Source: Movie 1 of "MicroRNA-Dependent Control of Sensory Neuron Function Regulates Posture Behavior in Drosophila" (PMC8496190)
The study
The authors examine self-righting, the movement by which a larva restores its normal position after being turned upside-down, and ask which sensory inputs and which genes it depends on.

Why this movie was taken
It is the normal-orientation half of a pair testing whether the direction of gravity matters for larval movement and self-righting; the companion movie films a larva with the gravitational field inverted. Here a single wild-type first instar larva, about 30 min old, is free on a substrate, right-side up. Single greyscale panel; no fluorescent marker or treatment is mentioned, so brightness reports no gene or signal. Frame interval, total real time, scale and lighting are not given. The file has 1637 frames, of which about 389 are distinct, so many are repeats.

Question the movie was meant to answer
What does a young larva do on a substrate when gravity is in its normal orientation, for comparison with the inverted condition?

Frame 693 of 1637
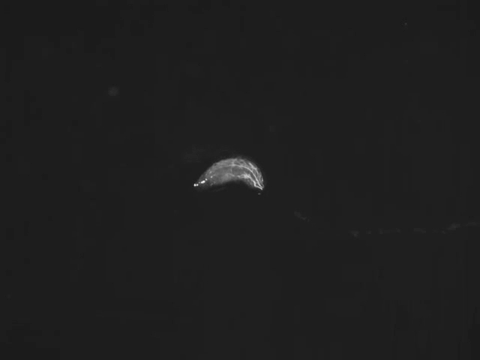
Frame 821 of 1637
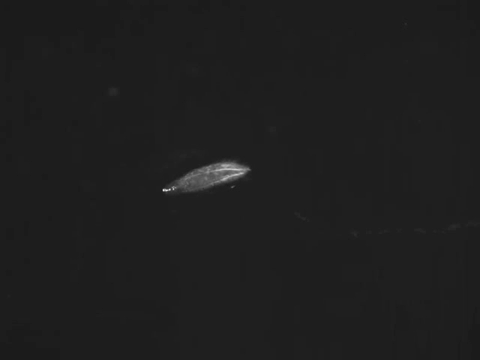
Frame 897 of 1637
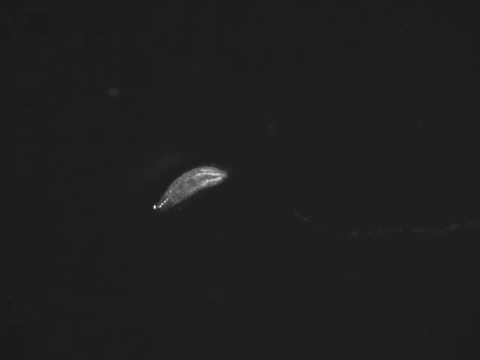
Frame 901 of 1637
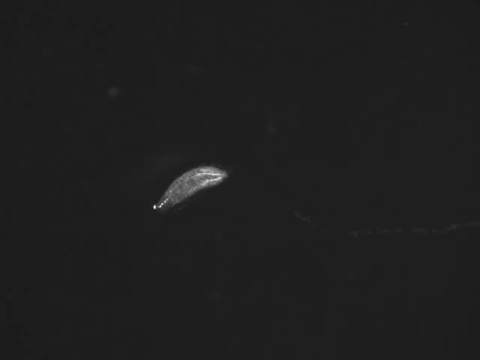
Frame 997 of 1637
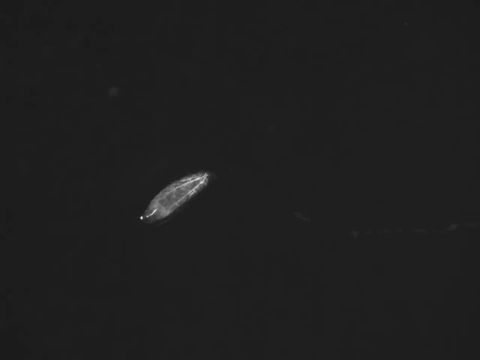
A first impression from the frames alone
The outward tail swing may be an ordinary posterior step taken along the curved body, not a separate realignment movement. Seen: between 702 and 748, 1309 and 1356, and 1590 and 1637 the tail moves by roughly a fifth of a body length each time, about the tail advance of a straight stride. Its direction lies close to the way the rear tracheal trunks point at the tail just before the move: nearly along it in the first turn, slightly outward of it in the later two. The move looks sideways only against the head-tail chord of a C-shaped body. Established: forward waves begin with the tail being lifted and moved forward. Inference: the nerve cord may need no dedicated tail-realigning command, because the normal wave applied to a bent body lets the rear follow the local axis. This offers a simpler reading than the notes' swing into line. Elastic recoil of the bent body is the main rival and should push the tail more across its local axis.

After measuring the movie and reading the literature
Larva's tail step also unbends the turned body
In 9 of 10 large tail steps made by two strongly bent fly larvae, the tail moved about a normal stride but veered to the outside of the bend, helping to bring the rear back into line with the head.

One needed test could not be settled: whether a contraction wave drives each bent tail step. Two image-based tests were unreliable even on straight strides, and there are no muscle recordings. What follows is about movement, not cause.

A larva that has turned its head stays anchored by its tail, so the body becomes a C. The first reader proposed that the later tail movement is an ordinary posterior step along the bent body, and only looks like a separate swing into line.

The movement is real and abrupt in all three turns. The size claim holds in 3 of 3: 0.16-0.21 body length, within the range of straight strides. It does not follow the tail-to-head chord in any of them. But it does not follow the local axis either: the tail goes 38, 33 and 43 degrees to its outside, against a median of 8 degrees in eight straight strides. A tail tracking a curved body should drift inward; it instead lands 8-11 px off the old midline.

Over both movies I counted ten large steps in strongly bent bodies. Nine were outward in every time window tried, six of seven in the inverted-gravity movie. Their forward part equals a straight stride (13.3 versus 14.0 px), with an outward part added (8.5 versus 2.0 px). In the three main turns the tail axis turned 1-11 degrees while planted and 37-51 degrees during the step.

Several results limit this. One strongly bent step (1345) is not outward. Five moderate bends were mixed. Two small moves in bent bodies went inward, probably while the bend was forming. A looser bend cut-off weakens the axis difference (p=0.10), as does using the trunks (p=0.12). The cut-off was chosen after a first look, events come from two larvae, and straight controls come from one.

The best reading is a stride-sized step together with unbending of the rear when the tail lets go. Passive recoil and asymmetric muscle action remain open, and a mainly elastic event is not excluded.

The source paper says only that turning is normal; Figs 1, 3 and 4 show nothing on it. The central idea, that ordinary peristalsis completes a turn without a special programme, was published by Lahiri et al. in 2011 (PMC3156121), and later models build it in. Only the outward, off-track direction was not found in print. It is a modest refinement, worth checking in larger tracked datasets.

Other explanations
1. Pure axial posterior step on a bent body (the first reader's reading): about 10%. For: stride-sized step; mixed direction at moderate bends; step 1345 close to axial. Against: 0 of 3 main turns near the axis, 9 of 10 bent steps outward in all windows.
2. Mainly elastic recoil, with little or no active step: about 15%, raised because no wave was shown numerically in the bent steps. For: higher peak speed, outward from the start (early angles -46, -23, -55 deg in main). Against: stride-sized advance along the axis; motion is not perpendicular; a visible wave in turn 1. Within the combined reading, passive recoil versus asymmetric muscle contraction cannot be separated here.
3. Dedicated tail-realigning command: about 5%. Nothing requires it and nothing excludes it.
4. Tracking artefact (glints, asymmetric trunks, body roll): about 10%. Early trackers jumped to glints and were dropped; the final marks sit on the tail tip in the sheets apart from a glint in Movie 2 before about frame 85, excluded. Roll could bias the axis, and the trunk axis gives a weaker group contrast (p=0.12), but the outward swing is visible directly.

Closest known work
Nearest: PMC3156121 (Lahiri et al. 2011; opened). Same: turns are completed by ordinary peristalsis, which brings posterior segments out of alignment with the tail into alignment with the head. Differs: second-instar larvae; gradual, about 2 segments 'making their way around the bend' per wave over 3-4 waves; large sweeps restart inside the bend; no tail displacement vector in the passages read. Left as new: only the outward, off-track direction of the tail step.
PMC4657977 (opened): model in which the rear 'gradually realigns itself with the front'; no tail step.
PMC13480992 (opened): bend reduced in proportion to forward displacement; two-segment body, no tail direction.
PMC6636753 (opened): mechanics with torsional springs and sliding friction, transverse motion not controlled; allows passive unbending, no outward tail step found in the passages read.
PMC11265794 (opened): terminal tripod planted before forward waves and head sweeps and removed when peristalsis begins; fits a planted-then-released tail, turn steps not measured in the passages read.

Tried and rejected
Contour-curvature and geodesic tail finders: jumped to glints; replaced by a local tracker.
Bend from head direction: unreliable in folded bodies; at >40 deg no clear difference (p=0.13). Tail-to-chord angle and the 30 deg cut-off were chosen after that, so the pooled test is exploratory; at 25 deg p=0.10, at 36 deg p=0.010.
Chord angle versus tail-axis rotation (rho 0.83): shares the starting axis, so not used as evidence.
Rear-brightness wave test and slanted-streak wave test: neither picks out the straight strides reliably, so neither shows nor excludes a wave.
Time-window check: direction held in 9 of 10 bent steps.
Gravity effect: not testable with one larva per condition.

